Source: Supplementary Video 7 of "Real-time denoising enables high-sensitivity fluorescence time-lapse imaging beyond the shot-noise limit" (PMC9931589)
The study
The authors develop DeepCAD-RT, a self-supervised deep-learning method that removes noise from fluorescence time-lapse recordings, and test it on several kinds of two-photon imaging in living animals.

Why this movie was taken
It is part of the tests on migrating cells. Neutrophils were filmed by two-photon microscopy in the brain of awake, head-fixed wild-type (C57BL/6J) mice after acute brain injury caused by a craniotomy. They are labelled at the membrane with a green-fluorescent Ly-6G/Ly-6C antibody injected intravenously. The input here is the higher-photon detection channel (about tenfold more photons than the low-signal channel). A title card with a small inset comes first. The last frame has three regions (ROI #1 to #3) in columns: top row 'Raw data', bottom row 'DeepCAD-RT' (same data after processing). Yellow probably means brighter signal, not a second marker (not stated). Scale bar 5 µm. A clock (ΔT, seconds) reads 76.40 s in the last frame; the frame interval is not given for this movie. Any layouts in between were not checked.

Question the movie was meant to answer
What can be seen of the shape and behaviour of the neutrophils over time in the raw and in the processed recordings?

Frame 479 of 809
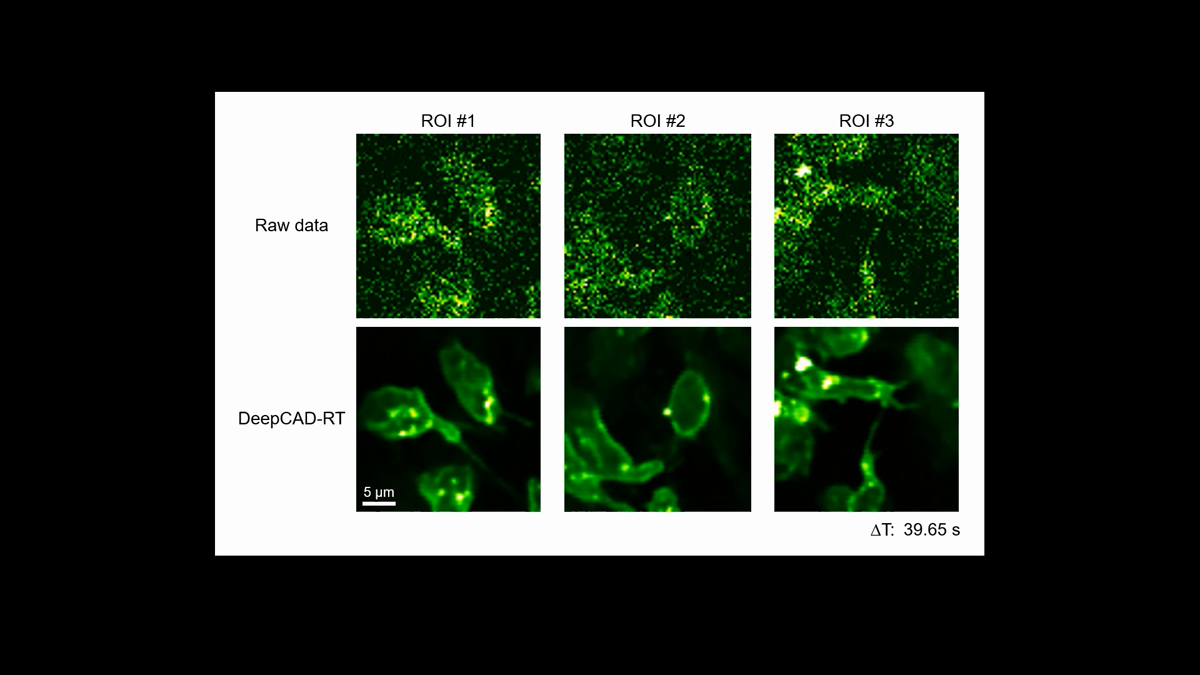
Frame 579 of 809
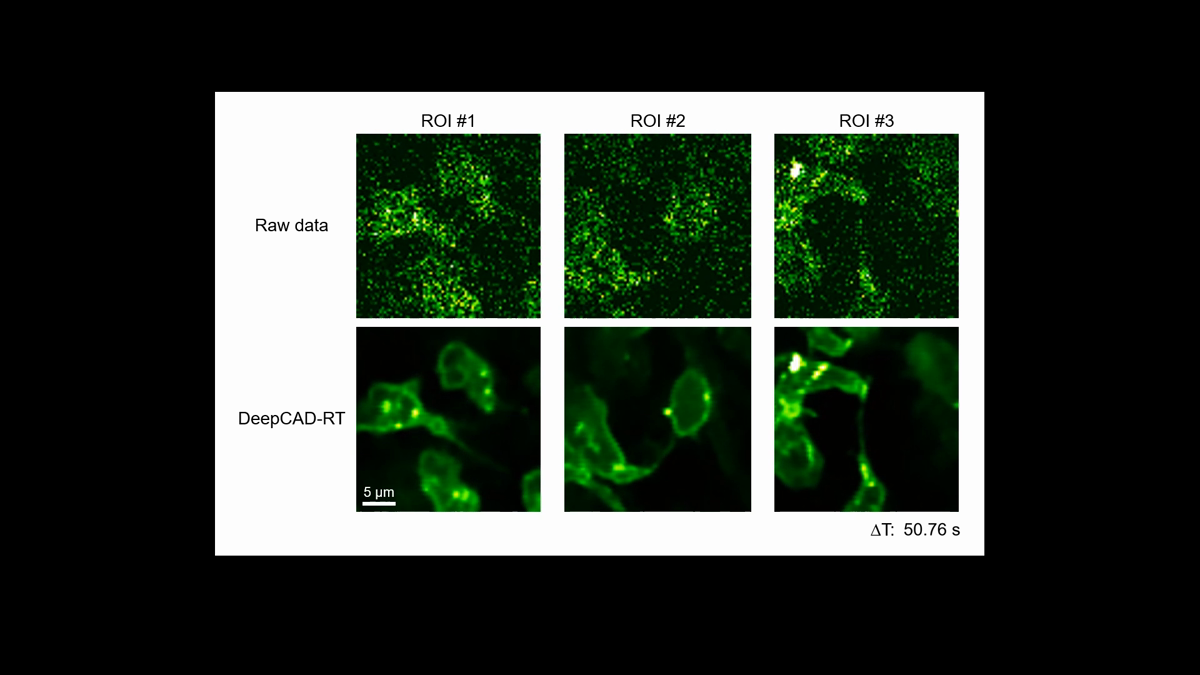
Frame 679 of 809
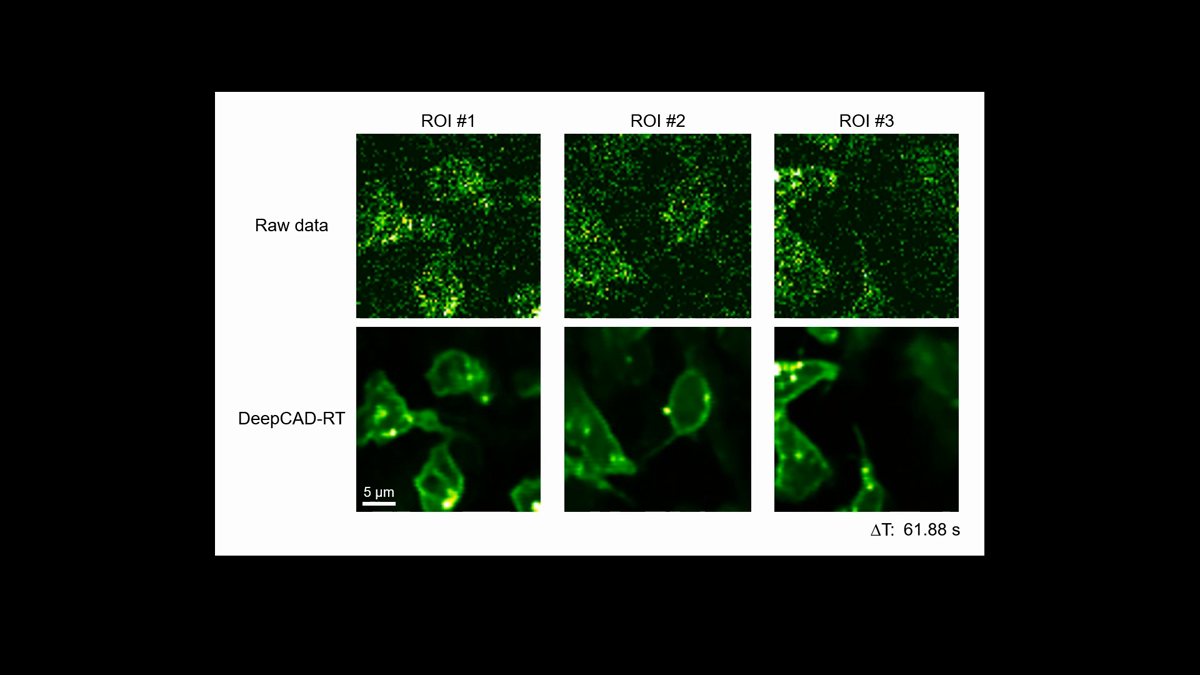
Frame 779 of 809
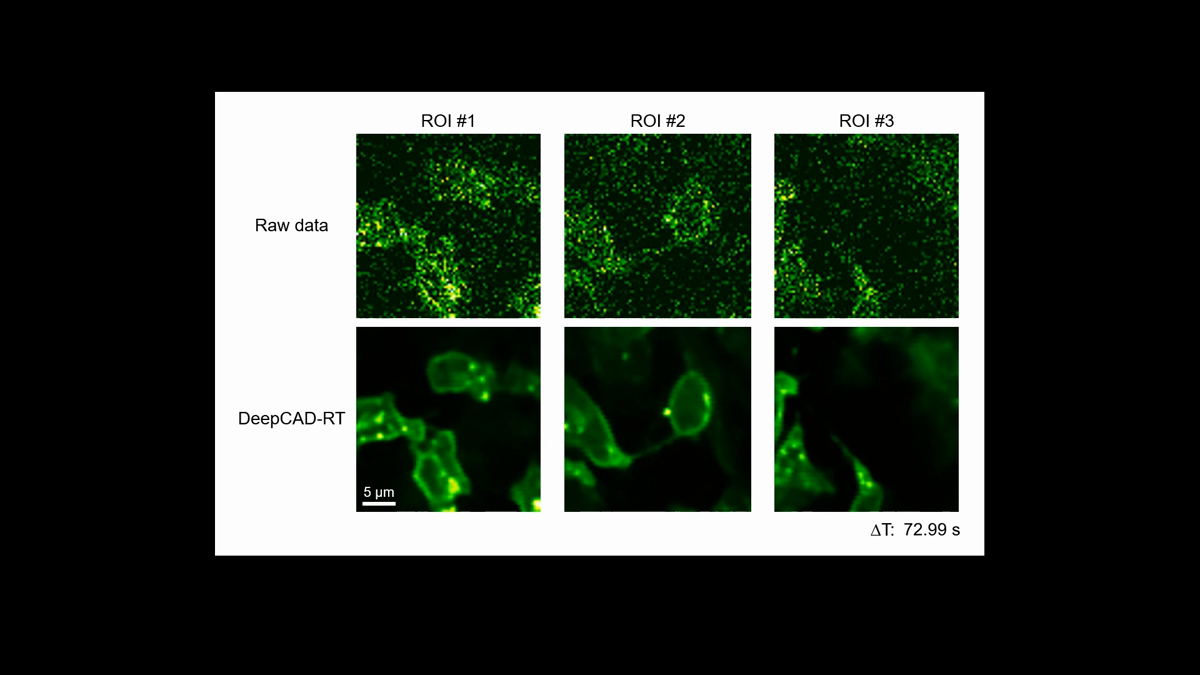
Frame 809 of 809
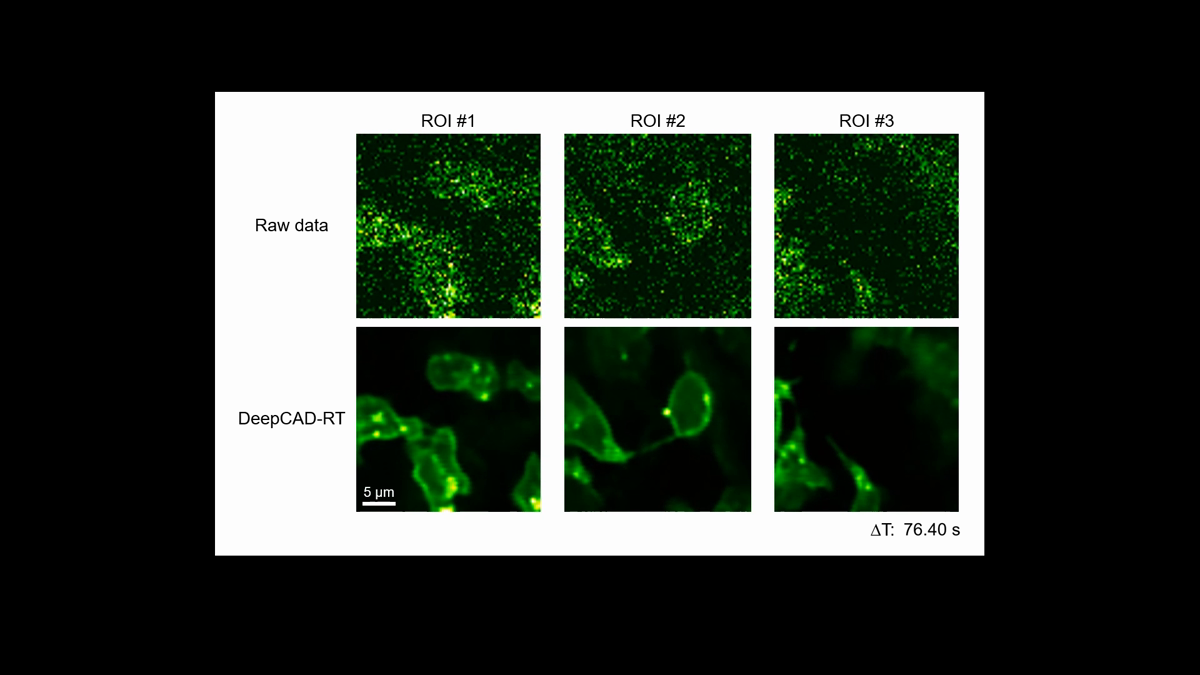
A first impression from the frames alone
A contact between two neutrophils thins into a durable thread that is curved at first and later straight. Seen: a broad junction becomes a neck, then an arm, then a fine thread clear from about 45 s and still present at 76.4 s, with raw photons along its course. It curves first and straightens as the lower cell draws back, and that cell's corner later tapers smoothly into it. Inference: the thread arises from a cell-cell contact and not from a substrate anchor, so it resembles an intercellular tether or nanotube more than a classical retraction fibre. The change from curved to straight suggests slack being taken up or side attachments being lost, and the taper suggests it carries load.

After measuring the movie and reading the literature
Thread left between two parting neutrophils
As one immune cell in an injured mouse brain pulls away from a neighbour that it seemed to touch, a fine and nearly straight membrane thread about 6 micrometres long remains between them for at least 30 seconds; the source paper already shows this same thread as a retraction fibre.

Two tests went against the finding or could not be run. The claimed change from curved to straight fails: once the thread is resolved at about 43 s, its contour is within about 1% of its end-to-end length at nearly all time points, and the small bow (at most about 0.4 um) is greatest mid-way, not first. Length and end-to-end distance grow together and then hold, so no slack is taken up. And the decisive tests of a cell-cell tether (depth, two-colour cells, cytosolic dye, force) cannot be run on this movie: one plane, 3.5 um axial blur, one label.

What is seen, in one thread: a neutrophil that appears to touch a stationary neighbour withdraws. Its tip thins to an arm, then a faint band, then a fine thread that lasts to the end at 76.4 s. It is real, since averaged raw frames show it and raw signal on its line exceeds the flanks by about 4 to 14 standard errors. Its width, mostly 0.8-0.9 um, is close to the 0.59 um lateral blur.

I first read a swing of 35-40 degrees about a fixed point. Fits that do not assume a fixed end give only about 16-18 degrees, and the early lines miss any common pivot by 0.5-0.8 um. The upper end is therefore placed only to about 1 um, at or near the neighbour's rim. Tension is an inference from straightness and the tapered corner.

The movie's other threads cut both ways. In region 1 the main thread also runs from a tail to a neighbouring neutrophil in early frames, which supports a neighbour as anchor. Later its end is free and it persists for about 20 s before shortening, so no neighbour is needed to keep it. In region 3 an existing thread meets another neutrophil and parts again within seconds. Of three blue-arrowed threads, one stays joined to a neighbour to the end.

The best explanation is an ordinary retraction fibre drawn from a withdrawing tail (about 80%), with even odds that its far end is on the neighbour. 'Nanotube' is not supported. The source paper shows this thread under an arrowhead in Fig. 3f and calls it a retraction fibre; Extended Data Fig. 7 and Supplementary Figs. 6 and 7 add nothing on it. Nearest work outside it describes composite tethers drawn as leukocyte and endothelium part. What is left as new is small: a possible neighbour-anchored retraction fibre in brain tissue.

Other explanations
(a) Closed cell-cell tether, about 47% (a sub-case of the best explanation). For: origin in an apparent contact; ends meet cell outlines >30 s; ROI 1 gives a second early example. Against: z unresolved; crowded field makes chance contact likely; free ROI 1 end later. (b) Same fibre anchored on matrix, vessel wall or debris beside, above or below the upper cell, about 40%. For: ROI 1 free end and a second ROI 1 thread ending in a dot; dim stationary structure by the upper cell. Against: the end coincides with the rim in the frames viewed. (c) Open tunnelling nanotube, about 3%: nothing tests continuity. (d) Protrusion grown from either cell, about 7%: it appears by thinning of a band, no tip was seen crossing the gap. (e) Denoiser artefact, about 2%: raw averages show it. Separate mechanism claim, slack taken up or side attachments lost: slack about 5%, contradicted by contour tracking chord; loss of side attachments about 15%, untested, though the turn around f657-673 and early line offset would allow it.

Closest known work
Nearest: PMC9931589 (source, opened): the same thread, named a retraction fibre; left over are the apparent origin in a neighbour contact and its near-constant straightness.
PMC8230032 (opened in part): neutrophil tethers 110-200 nm wide, up to about 16-20 um; composite tethers drawn from leukocyte and endothelial cell when separated after contact. Same: thread drawn at an adhesive contact. Differs: flow or force probes, not two tissue neutrophils.
PMC13237313 (opened in part): tunnelling nanotubes by cell dislodgement, both formation modes seen in zebrafish gastrula. Same: thread left as cells part. Differs: open continuity, untested here.
PMC7014225 (opened in part): neutrophil cytonemes/tethers, 150-250 nm, up to 80-100 um, over 10-20 min. Differs: slower and longer.
PMC10431918 (opened in part): elongated neutrophil uropods when detachment fails; no cell-cell thread in passages read.
Abstract only: PMC4928115 (rolling-neutrophil tethers bear load), PMC9786993 (retraction fibres left behind migrating cells).

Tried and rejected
My own claims withdrawn: a 35-40 deg swing about a fixed upper end (free fits in a check give about 16-18 deg and no exact common pivot), and that ROI 1 threads have no neutrophil at their end (41 show the main one reaching a neighbour early). Traces rejected: fixed-threshold path that ran along the cell rim and exaggerated curvature, column ridge that jumped to background. Membrane veil in the corner between thread and arm: raw 34-38 before, about 28-29 after, 28 in background; blur explains it. Denoiser invention: rejected by raw averages. Repeated frames: none found. Frames 725-731 (brain motion) excluded from fits.

